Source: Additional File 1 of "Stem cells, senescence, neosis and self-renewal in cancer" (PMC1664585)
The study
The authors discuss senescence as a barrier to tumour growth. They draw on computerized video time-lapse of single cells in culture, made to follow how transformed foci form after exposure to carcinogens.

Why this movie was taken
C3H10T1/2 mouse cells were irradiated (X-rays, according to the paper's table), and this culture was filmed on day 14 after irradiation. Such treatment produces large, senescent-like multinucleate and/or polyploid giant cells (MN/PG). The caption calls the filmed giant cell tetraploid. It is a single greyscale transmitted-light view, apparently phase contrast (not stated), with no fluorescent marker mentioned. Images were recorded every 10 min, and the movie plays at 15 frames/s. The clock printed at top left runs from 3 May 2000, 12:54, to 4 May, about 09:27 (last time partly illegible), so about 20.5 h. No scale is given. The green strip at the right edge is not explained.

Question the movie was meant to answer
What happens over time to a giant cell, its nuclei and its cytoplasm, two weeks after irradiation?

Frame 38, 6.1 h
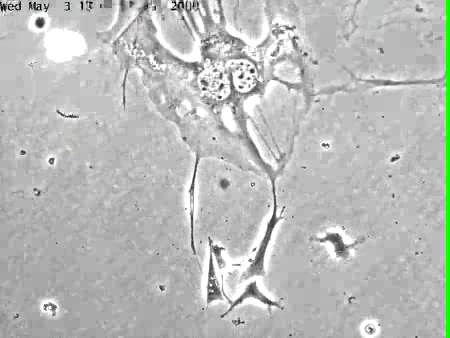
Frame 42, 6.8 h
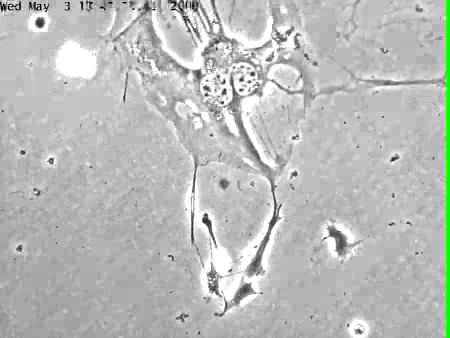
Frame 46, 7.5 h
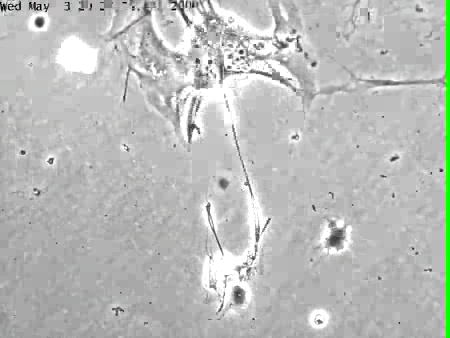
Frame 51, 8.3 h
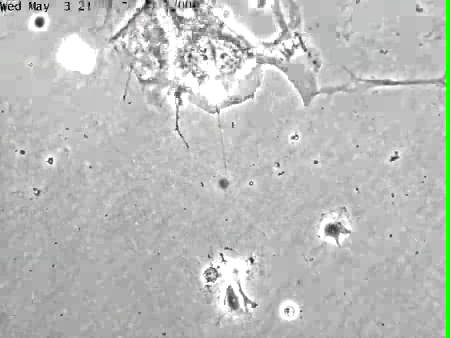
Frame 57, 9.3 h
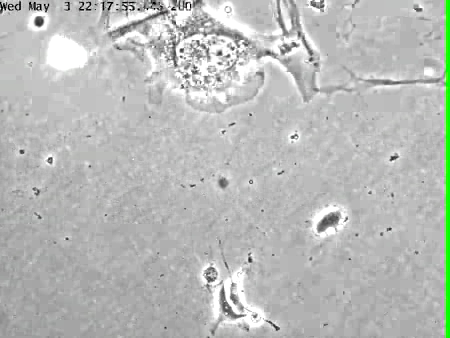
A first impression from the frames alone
A spindle-shaped body may be reeled in and absorbed by the giant cell, just before its cytoplasm becomes coarsely granular. Seen: by about 6 h the lower strand is a distinct smooth spindle behind a thin neck. After the first collapse a refractile spindle travels up the tail (7.6 h) and reaches the cell body by 8.1 h. No separate spindle is then visible on that path. The bright mass it joins flattens into coarse granules that veil the left nucleus for hours. Known: tail retraction is routine in fibroblasts, and polyploid cells can also fuse with or engulf other cells. Inference: the simplest reading is the giant cell's own cytoplasm recoiling, but uptake or fusion of a small cell would explain both the distinct spindle shape and the later granularity.

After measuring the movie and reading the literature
Giant cell probably recoils its own tail
The spindle that snaps up into this one irradiated giant cell is most likely the thick end of the cell's own stretched tail rather than a smaller cell being swallowed, although no membrane or nuclear label was used to prove it.

The deciding test, a membrane or nuclear label, cannot be run on this movie, so the spindle's identity is inferred. One event in one cell is described.

Seen: by 6 h a smooth spindle hangs below a thin neck of the giant cell. After about 7.1 h it brightens and leaves the lower cluster, and its refractile part moves 40 px in one 10 min step, joining the cell by frame 49 and trailing a thread. No separate spindle is on that path afterwards.

Is it a small cell? Earlier frames argue against it. By eye the same strand is a process of the giant cell for hours before the spindle looks distinct. The neck shows no bright border: in 4 of 4 frames its darkest path stays at or below 156 grey, while the path from the foot to the neighbouring cell meets 225-255 in 5 of 5. That test finds only halo gaps, and would miss two tightly pressed cells. The cell's left tail behaves alike, so 2 of 2 lower tails recoil with a bright bead, and the sheet between them collapses at the same time. Abrupt tail retraction is known in fibroblasts.

Several measurements do not help this reading. The strand path is interrupted by bright values at frames 13 and 19 (254 and 211, the first a misplaced end point, the second under an overlying cluster), and near background at frames 1 and 31. The neck rows were already thin at frames 10-13, then thick, then thin again, so the neck is not simply a late feature. Another strand of the cell joins this one around frames 13-22, and clusters touch the foot, so an added fragment is not excluded.

The granularity is ambiguous. Granules veil the left nucleus at time zero, and texture over it does not clearly rise after the collapse (27.8 before; 24.4-30.3 after). But texture above the nuclei rises from 17.2 to as much as 24.7, and the granular zone looks wider than just before. Packing of existing cytoplasm, compression, or early dying could each contribute; none was tested. Pale ovals below the nuclei later look like holes in the sheet, but I did not measure that.

None of the 5 other movies shows such an event in sampled frames, which could miss a brief one. The source paper does not mention it; its only figure is a drawing. Engulfment by senescent cells is known elsewhere, with labelled prey.

Own-tail recoil is the best reading at about 0.88; uptake or fusion about 0.05. Low interest.

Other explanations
Uptake or fusion of a small cell: about 0.05. For: distinct spindle shape, small cells crowd the foot, no spindle seen afterward, wider granular zone, pale ovals later. Against: continuity by eye, no boundary at the neck, the left tail does the same, no extra nucleus seen in frames 54-88 (weak).
Small cell or fragment stuck to the tail and dragged up: about 0.04. For: clusters touch the foot in frames 19-28. Against: no separate object seen after frame 49.
Nearly pinched-off piece of the cell's own tail that rejoined: about 0.02. Against: neck not seen broken at 10 min sampling.
Artefact: about 0.01 for the movement (consistent over frames 46-49). For the granularity at frames 46-53 compression and halo are a real contributor.
Separate cause of the granular look: packing of existing cytoplasm, or early dying (the cell rounds up and fragments from frame 91); both untested.

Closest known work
Nearest, opened: PMC10881163. States that fibroblasts migrate with irregular, abrupt retractions of a narrow trailing edge, often apparently passive on release of adhesions. Same: abrupt tail retraction, mouse fibroblasts (MEF, NIH3T3) used. Differs: not irradiated giant cells. Nothing new is left beyond one example in a giant cell.
PMC9632905 (opened): senescent tumour cells overtop and engulf labelled prey. Same: large senescent-like cell as candidate eater. Differs: labelled prey, no recoil along a tail.
PMC8334289 (opened): irradiated 4T1 giant cells, time-lapse every 2 h, death or neosis; names fusion and entosis as sources of giant cells. No tail event in the passages read.
PMC10669708 (abstract only): senescent cells engulf neighbours in a massive vacuole that persists for hours. The pale ovals here were not tested against this.
PMC5505699 (abstract only): mitotic entosis in epithelial cells; different setting.

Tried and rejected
Template match on the fixed dark speck: correlations 0.56-0.58 in most frames put it within 1 px, but 0.33-0.34 at frames 1, 40 and 46 mislocated it; no drift claim is built on it, though the speck stays in place by eye. Footprint by threshold filled the image and is not used, so loss of spread area is by eye. The right-tail kymograph was confounded by other bright objects. Fixed-box granularity follows cell retreat; nucleus-centred boxes were placed by eye and cannot resolve a modest change. My earlier statements that the neck was simply a late thinning, and that no vacuole was present, were too strong and are narrowed here.

